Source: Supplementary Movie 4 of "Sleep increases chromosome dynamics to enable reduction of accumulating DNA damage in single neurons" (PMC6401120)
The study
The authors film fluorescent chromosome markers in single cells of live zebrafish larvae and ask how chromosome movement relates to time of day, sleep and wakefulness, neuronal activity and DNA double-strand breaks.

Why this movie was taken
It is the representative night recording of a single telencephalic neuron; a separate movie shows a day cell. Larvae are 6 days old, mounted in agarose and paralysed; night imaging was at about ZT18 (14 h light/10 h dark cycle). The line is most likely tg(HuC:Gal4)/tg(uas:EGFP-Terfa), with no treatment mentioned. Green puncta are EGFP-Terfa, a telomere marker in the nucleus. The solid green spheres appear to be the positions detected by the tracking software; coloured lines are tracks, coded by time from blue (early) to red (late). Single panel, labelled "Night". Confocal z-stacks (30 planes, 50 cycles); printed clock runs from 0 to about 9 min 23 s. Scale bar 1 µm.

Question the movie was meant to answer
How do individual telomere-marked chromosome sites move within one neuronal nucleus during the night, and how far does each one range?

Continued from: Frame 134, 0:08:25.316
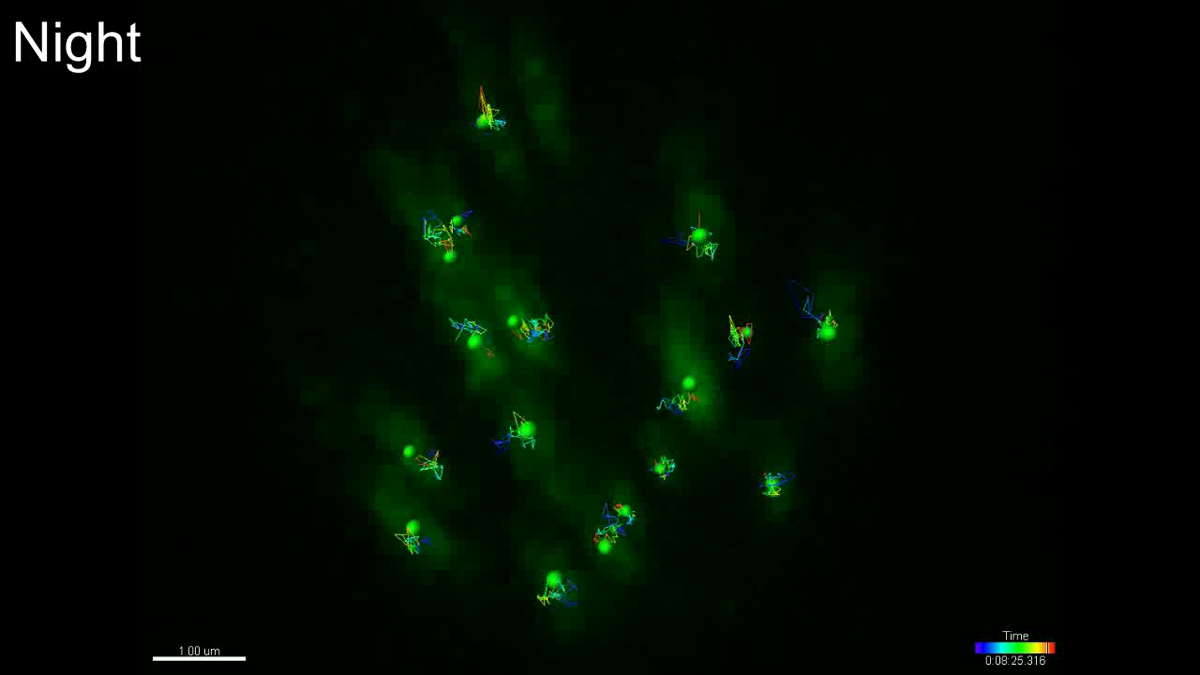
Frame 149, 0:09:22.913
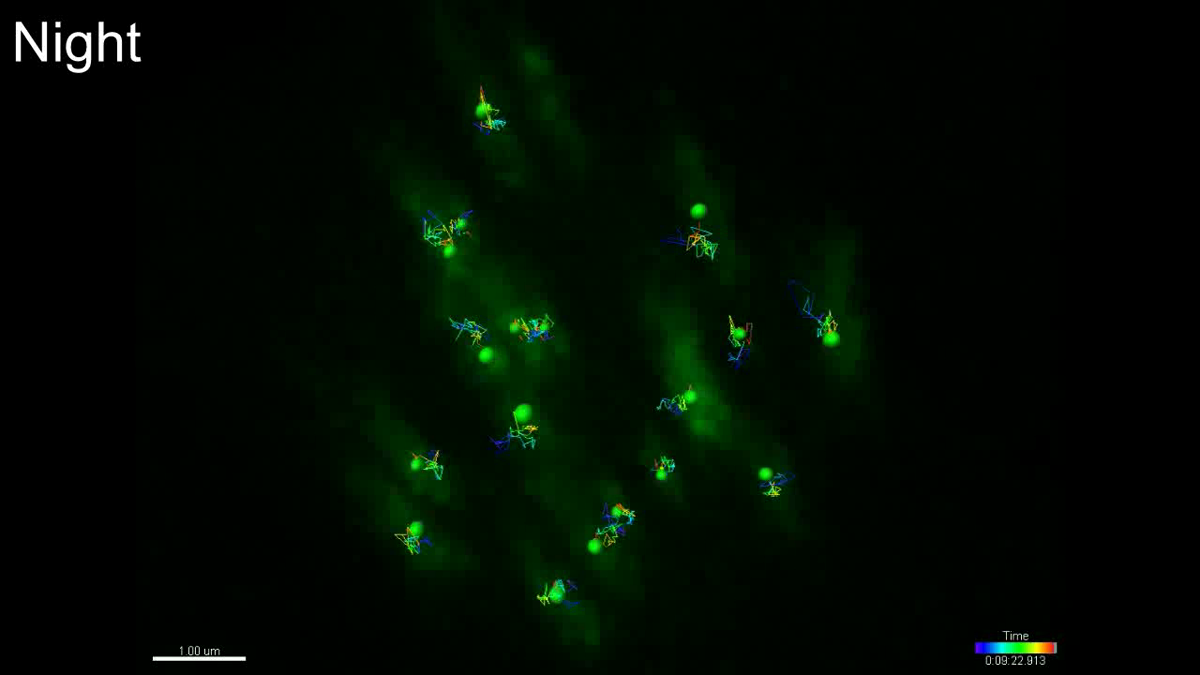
The chromosome ends finish as they began, shifting locally within neighbourhoods. Two step and hold: the outer left-centre telomere moves nearly 0.2 µm and stays for about 45 seconds, and the lower-right end does the same a step later, in a roughly opposite direction. Holding across several time points makes localisation error unlikely; local chromatin probably rearranged. The topmost end instead swings out about 0.4 µm and recovers over half of it, fitting elastic recoil or chance. The upper lower-left end comes almost all the way home near 9:00, then steps out again by over 0.1 µm, so its displacement was neither permanent nor fully reversed. At the last time point the upper-right end jumps about 0.2 µm outward, and the recording stops before any return could show.

The far-right end has kept to its patch for over six minutes. The lower pair dips briefly to about 0.33 µm but ends near 0.45, so neither fusion nor lasting separation occurred. Two markers again resolve at the inner left-centre site.

Over nine minutes no tracked end crossed this nucleus, supporting confined but unequal mobility, probably set by chromatin compaction or attachments. One night cell cannot show a sleep or time-of-day effect.

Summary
In this telencephalic nucleus, probably that of a postmitotic neuron, EGFP-Terfa marks chromosome ends. Thermal and ATP-dependent forces probably move them, while chromatin connections and nuclear attachments probably hold them back; in human cancer cells telomeres likewise move independently and unequally, and energy depletion slows the faster ones [PMC2585561]. About eighteen sites of roughly 100 expected ends were tracked, so the sample is partial.

From the first 11-second step, ends moved individually, mostly by 0.05–0.15 µm, with intermittent jumps of 0.2–0.4 µm. The far-right end wandered about 0.5 µm by 1:08, largely returned, left again by 2:06, then settled at 2:52 and kept to its patch for over six minutes. The compactly tracked end stayed within roughly 0.25 µm throughout. The lower pair nearly met at 0:22, 2:17 and 4:35 but separated each time, ending about 0.45 µm apart; the upper-left pair nearly met at 1:54 and around 6:53 and also reopened.

Some displaced ends came back, notably around 5:09 and 7:40, while others held new positions for tens of seconds. By 9:23 none had crossed the nucleus. Elastic restraint fits this, though chance reversals and localisation error could contribute.

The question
The movie answers partly. Within this night nucleus, telomeres make small, irregular, mostly independent steps and stay in local territories about 0.25–0.8 µm across. The far-right end ranges widest and the compactly tracked end least. Typical displacement grows slowly, from about 0.1 µm over 11 seconds to about 0.25 µm over nearly six minutes, far less than free diffusion would give. It levels off clearly for the compact end but not for the average end, so slower, wider roaming is not excluded.

In the companion day movie of a different cell, measured the same way, ends range over only about 0.15–0.45 µm in the same time, with steps roughly half as long. That direction fits greater night mobility, but one cell of each, with no measure of sleep, cannot establish it. All distances are approximate projections, depth is unresolved, many ends are untracked, and one marker, the far-right end's neighbour, sits on no visible focus.

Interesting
First, the far-right end shifted early and then stayed confined. Its chromatin may have changed attachment or compaction; that it moved is fairly certain, the cause is not. Labelling lamina or heterochromatin alongside Terfa, with longer tracking, would test this.

Second, close ends approached and separated repeatedly in two pairs, and the inner left-centre site showed two markers from the start, later up to about 0.35 µm apart. Such sites may hold neighbouring chromosome ends that associate only briefly. I am fairly confident about the pairs' reversibility, less about the inner site. Two-colour labelling of specific chromosome ends, measured in three dimensions, would distinguish association from overlap.

Third, the haze around many ends stretched along a shared axis that swung by roughly 60–70° between 2:40 and 3:26, then held close to that new direction, while the marker positions showed no matching rotation. The day cell's haze keeps roughly the same axis. The nucleus may have tilted while software corrected for it, so the tracks may exclude whole-nucleus motion, or leave a little of it in, as at 2:52 when several ends stepped the same way. Confidence is low, because display tilt or optical blur could look the same. Uncorrected stacks with a nuclear-envelope marker and fixed-tissue controls would decide.

